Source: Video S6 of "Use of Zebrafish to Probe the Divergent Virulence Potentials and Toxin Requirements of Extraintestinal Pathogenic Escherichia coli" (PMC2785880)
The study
The authors inject E. coli strains into 48 h post-fertilisation zebrafish embryos, either into the pericardial cavity (P.C., the fluid-filled sac around the heart) or into the blood, and follow the embryos for 24 h to compare how the strains behave in the host.

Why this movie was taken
To document the appearance of live embryos after P.C. injection with UTI89 (a human cystitis isolate) or APEC01 (an avian isolate). It is a series of separate clips from a camera on a stereomicroscope, showing different body regions, including the head and heart region and the tail. Printed labels give time (hpi, hours post-inoculation), strain and injection site; the first clip is UTI89 at 6 hpi. Other times vary. The shown frames look like white-light views. Strains for imaging carried a plasmid for destabilised GFP, so any green fluorescence would report recently viable bacteria. Dose, frame interval and scale are not stated for this movie.

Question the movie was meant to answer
What do the heart region, blood flow, body and tail of embryos look like at various times after P.C. injection of these strains?

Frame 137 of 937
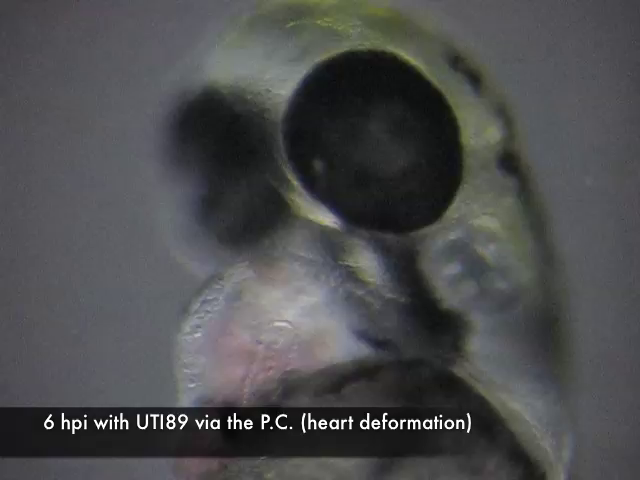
This is the head and heart region of a zebrafish embryo about 54 h old, judging from injection at 48 h plus the labelled 6 hpi. The opening title presents these clips as outcomes of infection other than death, so these are meant to be living fish. At this age the heart is a looped tube: venous blood crosses the yolk into the atrium, passes to the ventricle, and leaves through the outflow tract toward the gill arches and head. The thin-walled pericardial sac gives it fluid-filled room to beat. The embryo relies on innate immunity, chiefly macrophages and early neutrophils, so UTI89 placed in this sac tests whether those cells contain the bacteria before they damage the heart or reach the blood.

Now the sac bulges below the eyes, in front of the yolk, and its outer wall is beaded. The study's uninfected embryo, filmed the same way, has finer beading on this wall, so part of it is probably ordinary skin-cell relief; rounded cells, attached leukocytes or bacterial clumps could make it coarser here. Haemoglobin colours the heart region, so red cells are present there, but the chamber borders are hard to trace. The caption reports heart deformation, and fluid build-up, inflammation or direct toxin injury could each contribute. Much of the head remains translucent, with the ear region distinguishable behind the eye, arguing against widespread tissue death. One frame cannot show whether the heart beats or blood moves.

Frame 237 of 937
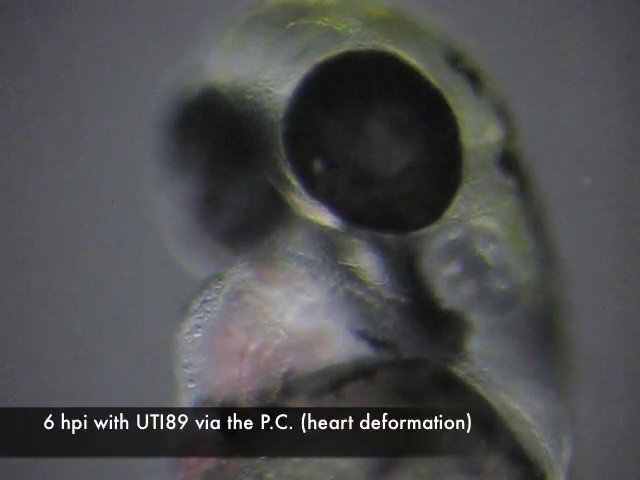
The UTI89-infected heart is beating. A narrow, pale-walled structure in the middle of the sac contracts regularly, about seven times here at roughly 15 frames per beat: the bright arc at its top fades and drops toward the yolk, reopens as a ring, then widens again, while the eye, ear and sac wall stay still. The study's uninfected embryo also takes about 15 frames per beat, so if both movies play at the same speed the pacemaker is working at a near-normal rate. What differs is the stroke. In the uninfected embryo two broad chambers nearly fill the sac and swap blood at every beat; here the moving region is only about a third as large.

A little blood probably still passes through, because haemoglobin strengthens and weakens along the tube with the beat, out of step between its jaw-side and yolk-side ends, as it does between the two uninfected chambers. The broad patches of red cells in front of the tube, toward the jaw and behind it do not pulse. They may be leaked into the pericardial fluid or held in a part of the heart that no longer contracts. The sac does not visibly swell further.

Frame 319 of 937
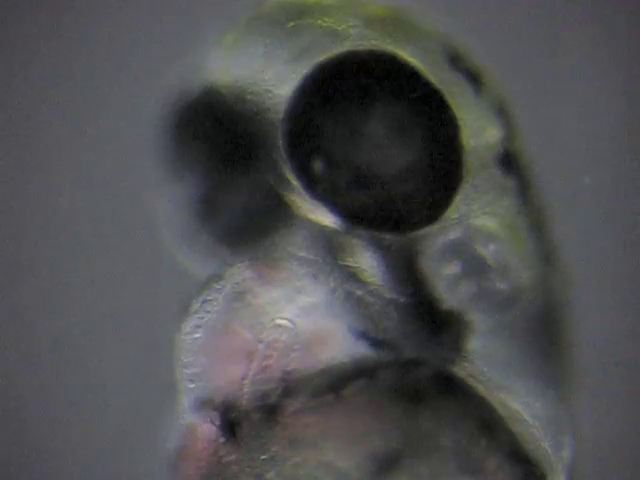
The UTI89-infected heart keeps beating at the same pace, about five more times, with no missed beat. The moving structure is a thin tube running from the bright arc down to the yolk, its two beaded walls drawing together and apart with each stroke. A heart this narrow fits the labelled deformation: rhythm survives, but a thin tube can move little blood per stroke. Toxin injury to the muscle, compression by fluid or inflammatory swelling could each have shrunk it, and the movie does not tell them apart.

The larger patches of red cells on both sides of the tube stay in place through every beat, so they lie outside the working lumen. Blood leaked into the sac, or stranded in a chamber that no longer contracts, would both look like this.

With the lower sac now uncovered, blood is also visible at the front of the yolk beside dark melanophores, near the route of venous return, and it does not pulse visibly either. That suggests poor forward flow despite a regular beat. The sac wall keeps its beads and does not distend further.

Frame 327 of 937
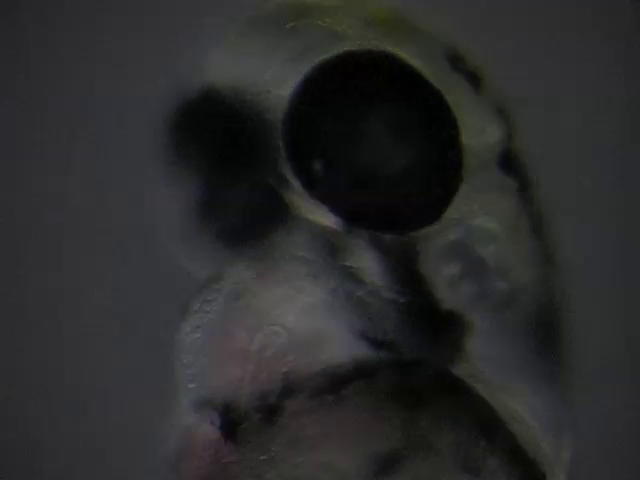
The UTI89-infected heart makes another of its regular contractions. The bright arc at the top of the tube narrows and vanishes, then reopens lower down as a ring, while the parallel walls below lose and regain their outline; the eye and yolk border stay still. The same sequence marked each earlier stroke, so this is the ordinary beat seen at one phase, not a new twitch or a tug from outside.

The patch of red cells near the jaw seems to pale as the clip darkens, and the patch on the ear side less so. These patches held steady through all the earlier beats, so the fade is the likelier cause, and no movement of blood between compartments can be read from it. The sac does not swell further.

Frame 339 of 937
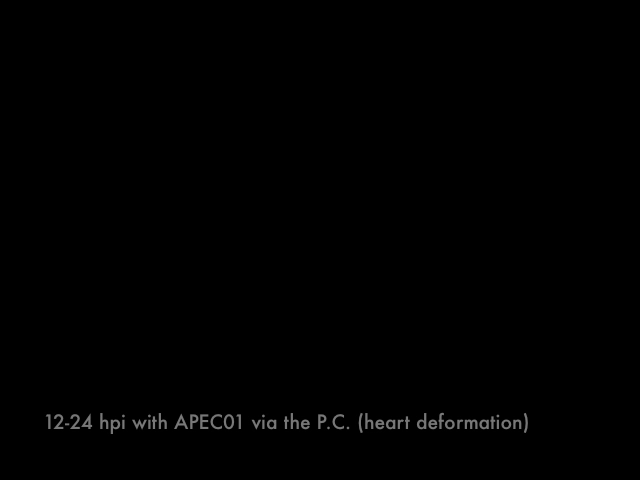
The UTI89-infected heart relaxes from its last visible contraction as the clip ends: the ring at the top of the tube widens and flattens back toward the arc seen before each stroke. The rhythm therefore continues up to the fade, and the failing part of this heart is its size and output rather than its pacemaker. The fading image adds nothing about the fate of the blood outside the tube.

The movie now moves to embryos given APEC01 in the same sac, at 12-24 hpi, so probably about 60-72 h old. No tissue is visible yet; the label reports heart deformation here too. A healthy heart of this age is well looped, beats strongly and is building its valves, while bacteria left uncontrolled in the sac would have had hours more to multiply and provoke inflammation. Shared deformation would suggest a common response to infection of the sac, but strain and time both differ, so the clips cannot rank virulence.

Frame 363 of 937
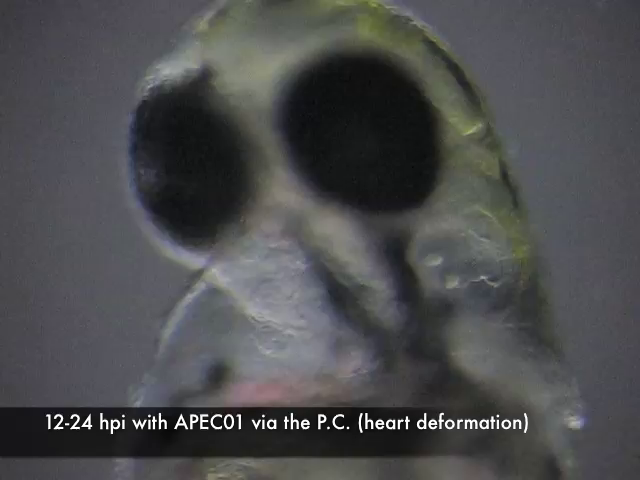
The embryo given APEC01 seems to have fluid around its heart: a thin, translucent wall bows outward from beneath the eyes toward the yolk. Heart failure, inflammation that makes vessels and lining leaky, or both could cause this. Haemoglobin marks a band of red cells near the base of the sac, close to where venous blood enters the atrium, with only a faint tint toward the jaw. Blood may therefore be pooling on the inflow side, though a filled chamber caught at one phase of the beat, or blood leaked into the sac, would look similar.

The wrinkled, pale tissue between jaw and blood could be pharyngeal floor, sac lining or distorted heart; I cannot trace atrium and ventricle. The eyes and inner ear remain recognisable, arguing against general tissue breakdown. The vivid pigment along the top of the head is probably in xanthophores, not bacterial GFP. This single view cannot show beating, and a different embryo cannot show progression from the UTI89 clip.

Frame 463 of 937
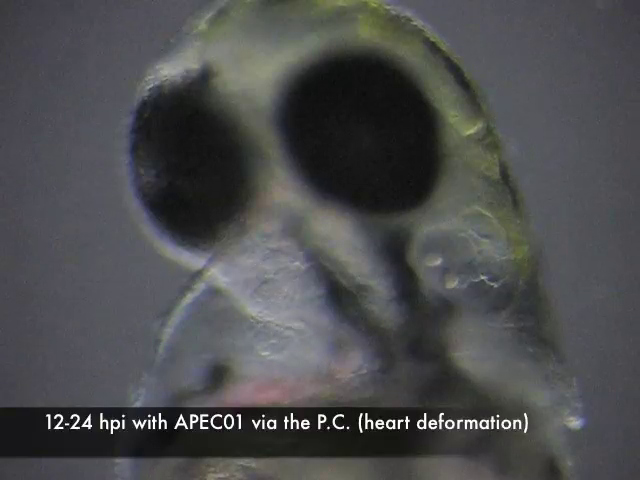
The APEC01-infected heart is beating. The lower end of the wrinkled tissue beneath the jaw contracts about six times here, at an even 18 or so frames per beat, changing each time from a creased edge to a smoother outline and a small rounded loop while the eyes, ear and sac wall stay still. That end is therefore working heart, and the motionless pale tissue above it is probably pharyngeal floor. The moving region is only about a fifth of that in the study's uninfected embryo, and it carries little visible haemoglobin, so this is a small, nearly empty heart. The beat is also somewhat slower than the 15 frames seen in that 48 h embryo, if both play at the same speed, although the rate should rise from about 137 to 171 per minute between 48 and 72 h (PMC13262856). A failing or poorly filled heart, or cooler conditions, could slow it.

The band of red cells at the base of the sac does not pulse with the beat. It is thus not a chamber filling and emptying, but blood held up on the inflow side or leaked and settled there. The sac stays bowed without swelling further.

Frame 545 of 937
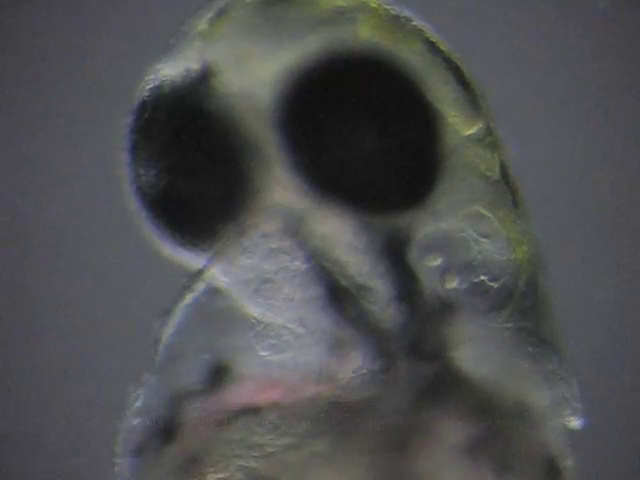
The APEC01-infected heart keeps its slow, even beat, about five more strokes, with the same small loop of tissue moving each time. With the label gone the blood it fails to move is easier to read. The red cells form a thin, tapering layer along the front of the yolk, with a dark melanophore tract at its outer end, and this layer stays unchanged from beat to beat. That fits blood held up in the venous inflow, which at this age crosses the yolk surface to reach the heart; red cells that leaked and settled against the yolk could look the same. The heart hangs in clear fluid a little above this layer, so the two may be poorly connected, perhaps because fluid pressure has stretched or narrowed the inflow. That is a guess.

The sac fluid stays largely clear, so the small heart is not stirring red cells into it. The sac wall is smooth near the jaw but rough where it meets the yolk, possibly from surface cells or attached debris. Its bulge is unchanged, so the fluid build-up appears steady over this interval.

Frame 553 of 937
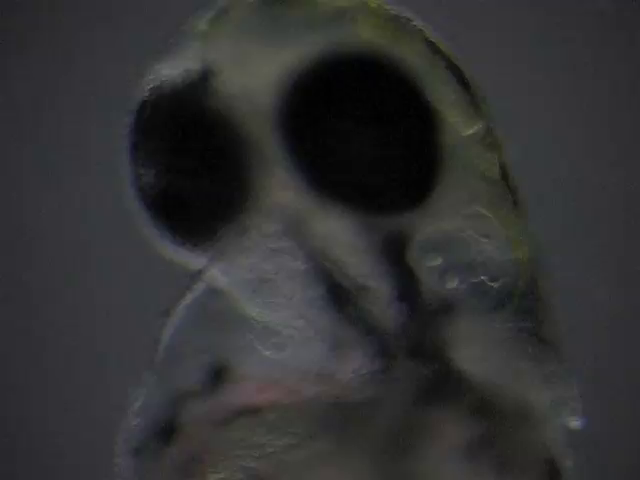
The APEC01-infected heart goes through part of another regular beat as the clip starts to fade. The lower end of the heart tissue beneath the jaw passes from a creased edge to a smoother outline and then to a small rounded loop, the same sequence as in earlier strokes, while the eyes and the otoliths in the ear stay put. A jaw-muscle twitch or passive tugging would not keep such even time.

The red cells stay layered along the front of the yolk, and their paling follows the fade, so this stroke does not visibly clear blood from the inflow side. The sac also keeps its bulge. A regular but small beat with poor forward flow is the best reading. Zebrafish embryos can survive several days without circulation (PMC7554775), which could help explain why the head keeps its form.

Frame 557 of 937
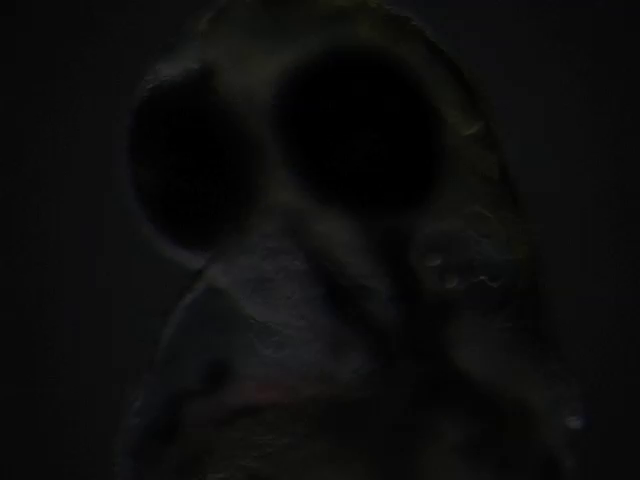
The APEC01-infected heart is in the slow, low-motion part of its cycle as the clip fades out: the small loop beneath the jaw stays nearly still over these few frames, which cover only about a quarter of one of its beats. The stillness is a pause between strokes, not arrest.

Red cells still lie along the front of the yolk. The fainter end of their layer, toward the ear side, disappears first, but the whole embryo is dimming, so this is not evidence that blood has moved on into the heart. The sac also keeps its bulge. Blood held up on the inflow side of a beating but poorly pumping heart remains plausible, with red cells leaked into the sac as the alternative.

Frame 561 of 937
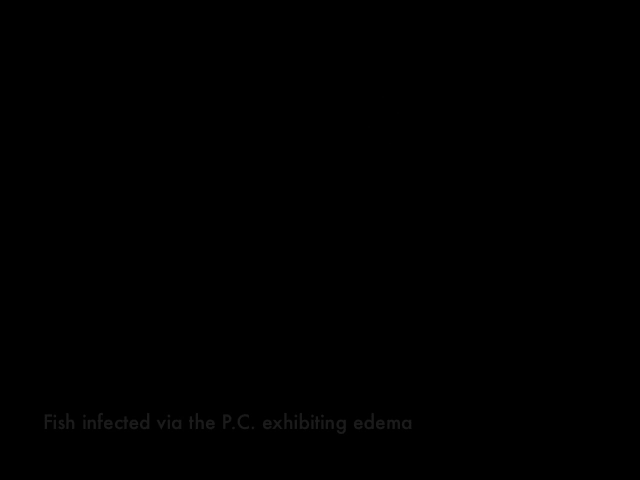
The APEC01-infected embryo has faded from view with its heart still beating and its blood still layered against the yolk. The movie now turns to fish infected through the pericardial sac and labelled as showing edema. No tissue is visible yet, and the label gives neither strain nor time.

Edema means that fluid enters a tissue space faster than it is removed. A zebrafish embryo in fresh water constantly gains water by osmosis, and from about 48 h its pronephric kidney needs blood pressure to filter the excess out. A failing heart could therefore cause swelling by slowing filtration and raising venous pressure, while bacterial toxins or inflammation could make vessels leak. The label makes fluid build-up a recognised outcome of this infection route, consistent with the bowed sacs seen earlier, but it does not identify the cause or confirm edema in those embryos.

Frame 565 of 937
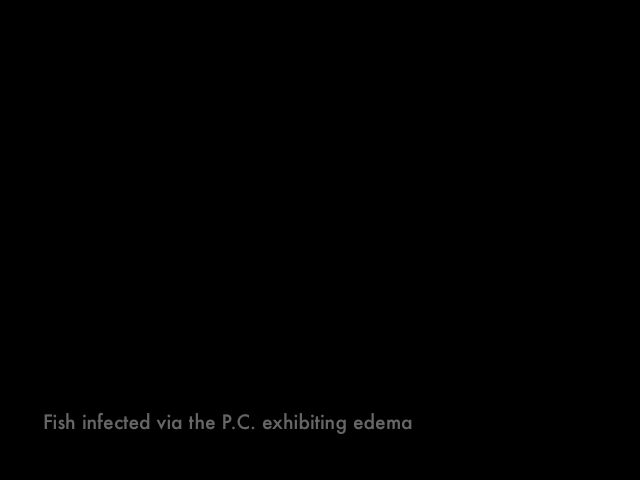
No fish tissue has come into view yet; only the edema label has brightened, so this interval adds no evidence about the heart, the blood or the swelling itself, and the strain and time remain unstated.

When the embryos appear, the site of the fluid will be the most useful clue. Swelling confined to the pericardial sac would fit local inflammation from the injected bacteria or early heart failure, since a struggling heart in zebrafish embryos often shows first as fluid around it. Swelling that also spreads around the yolk or under the skin would point to a whole-body failure to balance water, through lost kidney filtration, leaky vessels or damaged skin. These causes can overlap, because a failing heart also starves the kidney of filtration pressure, so location alone will not settle which came first.

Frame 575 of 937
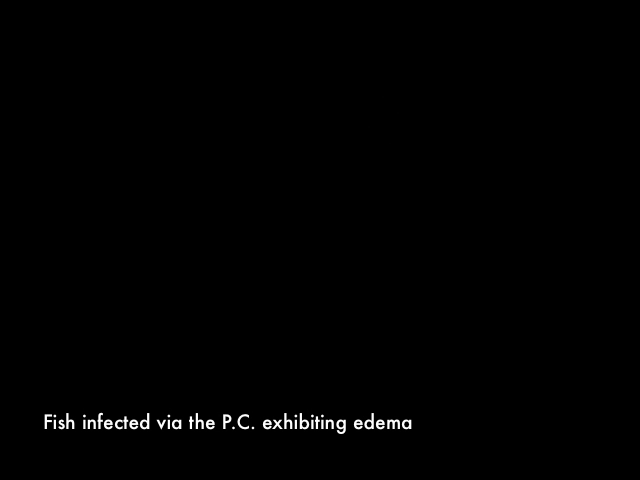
The infected fish are still out of view: only the edema label reaches full brightness, so nothing is learned here about where the fluid lies, how fast it built up, or whether the heart still pumps. The fully lit label still gives no strain or time, so the coming swelling cannot be assigned to UTI89 or APEC01, or to an early or late stage, from this title alone.

One further caution applies once tissue appears. Injection itself punctures the sac and adds a little fluid, and without a mock-injected embryo beside it a mild bulge could partly reflect that handling. Marked swelling, or swelling well away from the injected sac, would be harder to explain by the needle and would point more strongly to infection disturbing circulation, vessel walls or water balance.

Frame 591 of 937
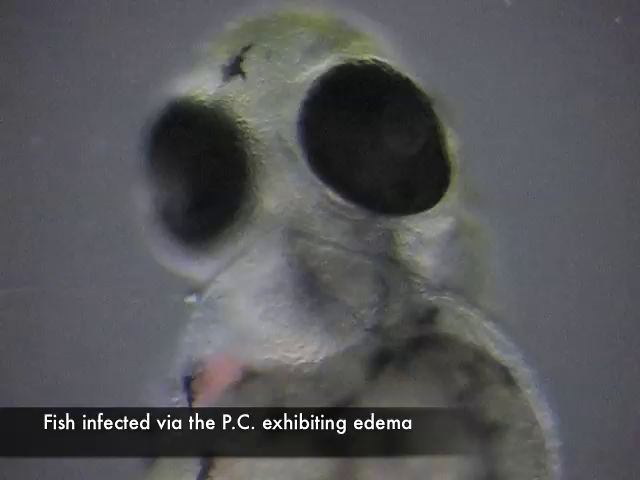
Fluid appears to have collected around this embryo's heart and possibly over its yolk. A translucent sac fills the space between the jaw and the front of the yolk, and a clear band separates the yolk's dark margin from the beaded outer skin on the side below the larger-looking eye. If that band is fluid, the swelling reaches beyond the injected sac, which favours disturbed circulation, leaky vessels or failing water balance over needle fluid alone. A tilted view of normal skin and sac could exaggerate it.

Haemoglobin marks one compact patch of red cells where the sac meets the yolk, beside a dark melanophore. This could be blood held up at the venous inflow, or cells leaked and settled there. The grey, folded tissue beneath the jaw could include the heart, but I cannot separate it from pharyngeal floor. The eyes keep their form, so the head has not broken down. This first view cannot show beating or flow, and strain and time remain unstated.

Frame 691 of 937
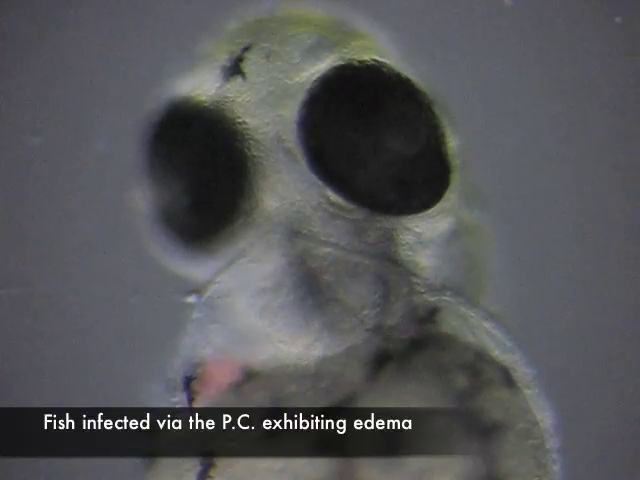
The edematous embryo's heart is beating. The pale tissue that ends at the yolk contracts about six times here, evenly, at roughly 18 frames per beat: its lower edge goes from creased to smooth as it draws back, then creases again, while the eyes, head melanophore and outer sac wall hold still. This tissue is therefore heart, lying beneath the jaw. Its moving area is about a quarter of that in the study's uninfected embryo and its beat somewhat slower (about 15 frames there), if both movies play at the same speed. A small stroke could reflect weak muscle, poor filling or pressure from the surrounding fluid.

The heart is pale, with no visible surge of haemoglobin during a beat, whereas in the uninfected embryo blood alternates between the two chambers. The red cells stay in one compact patch beside the melanophore and do not pulse with the strokes, so they are stranded at the inflow or leaked, outside the working heart. The heart beats but appears to carry few red cells forward.

The sac and the clear band over the yolk do not visibly widen, so fluid gain and loss are either near balance or too slow to show here.

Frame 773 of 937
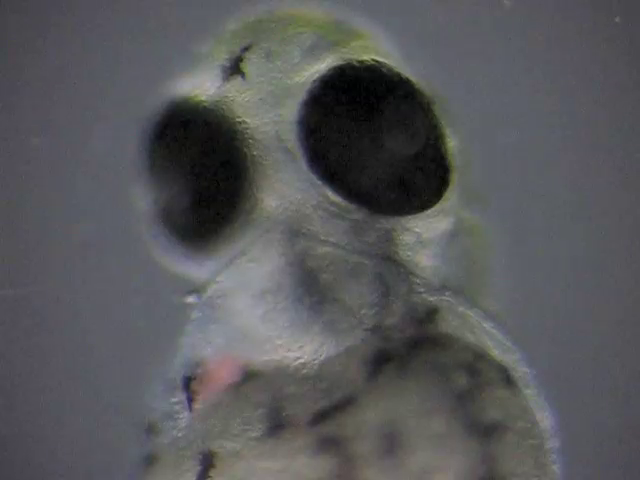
The edematous heart keeps beating evenly, between four and five more strokes at about 18 frames each, yet it clears no blood from the inflow side. Each stroke repeats the creased-to-smooth change at the heart's lower edge while the eyes and sac wall hold still. The failure here is of output, not of rhythm.

With the label gone, the red cells form a small wedge that narrows beside the melanophore, unchanged from beat to beat, with no visible blood trail continuing over the newly exposed yolk. At this age, venous blood normally returns across the yolk in broad channels, so few red cells may be arriving and the wedge could be a stranded pool. Leaked cells, or a thin stream hidden against the opaque yolk, remain possible. The sac and the clear band around the yolk keep their width, so the swelling looks established rather than visibly growing.

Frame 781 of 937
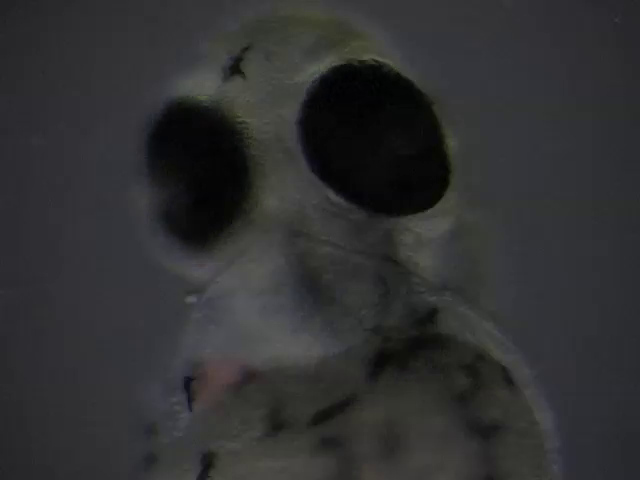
The edematous heart is partway through another of its regular beats: the lower border against the yolk goes from creased to smoother and draws back toward the jaw, as in every earlier stroke, while the eyes, head melanophore and sac wall hold still. The wedge of red cells looks flatter, with a faint extension along the yolk edge, but the clip is darkening and the wedge did not shift with any earlier beat, so blood being nudged by the heart is not supported.

The red cells remain beside the same melanophore, which fits a contracting heart that is not drawing on this pool. The sac and the clear band over the yolk keep their width, so the swelling outlasts this clip without visible gain or drainage.

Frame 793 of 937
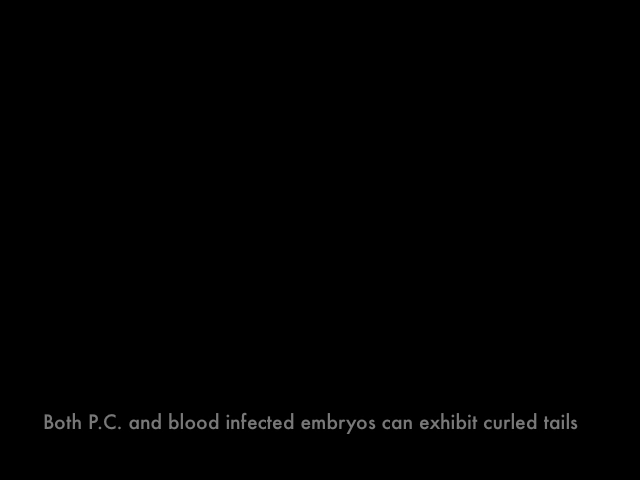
The edematous embryo fades out with its heart still in rhythm and its red cells still beside their melanophore; the sac keeps its outline. Too little of a beat is left to add anything about flow.

The movie now turns to the body axis. Its label says that embryos infected through either the sac or the blood can have curled tails, though no tail is visible yet and neither strain nor time is given. If both routes can bend the tail, injury confined to the pericardial sac is not required. Bacteria or toxins reaching the trunk, poor blood supply, or general illness could be shared causes. A zebrafish of this age normally has a straight trunk, supported by a stiff, fluid-filled notochord and balanced muscle blocks on both sides. Uneven muscle contraction or damage, or a weakened notochord, could therefore bend it. Curling is also a common, nonspecific sign of sickness in zebrafish embryos, so it would not identify a mechanism by itself.

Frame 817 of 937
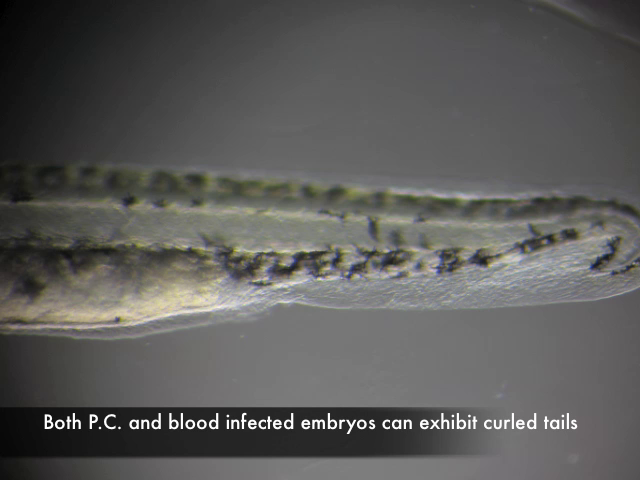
The tail of this infected embryo hooks sharply toward its belly side, but only near the tip. The trunk and most of the tail stay straight, and the clear axial band, probably mainly notochord, tapers evenly into the bend. The dorsal melanophore stripe follows the outside of the curve while the ventral pigment doubles back inside it, so the body axis itself is bent, not just the fin.

This localised hook argues against collapse of the whole notochord or one-sided contraction of all the trunk muscle. The tip is the last part of the axis to form and lies at the far end of the blood supply, so it may be especially vulnerable, but that is a guess. One view cannot separate a fixed deformity from a held muscle contraction.

No obvious band of red cells marks the vessels beneath the notochord, which could fit poor circulation, although thin vessels behind melanophores are easily missed. The clear margin under the yolk extension is probably ordinary fin fold rather than edema.

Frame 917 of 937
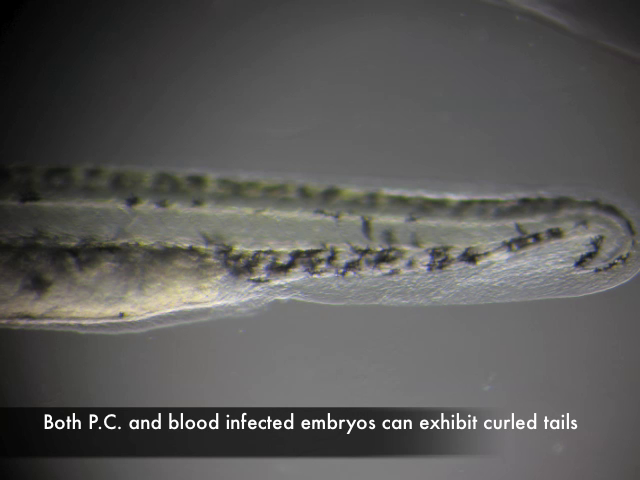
The tail's hook is seen more fully, but nothing new about its behaviour is recorded. This part appears to be a still picture shown with a slow, even widening of view: fish, background and shading all shrink together, without the flicker of the live clips. The unchanged posture therefore cannot separate a fixed deformity from a held muscle contraction, and absence of a twitch or of moving blood means nothing here.

The anatomy is informative. More of the tip is now visible, and the axis makes a smooth, nearly complete hairpin: the dorsal melanophores follow the outer curve to the end, and the clear axial band continues around it. That continuity argues against a snapped or missing tip and fits an axis that grew or was pulled into a curve, perhaps because its ventral tissue elongated less. The fin fold spans the inside of the bend, with fine oblique lines that are probably its collagen-rich supporting fibres (actinotrichia), so it has not collapsed. The bend's cause remains unresolved.

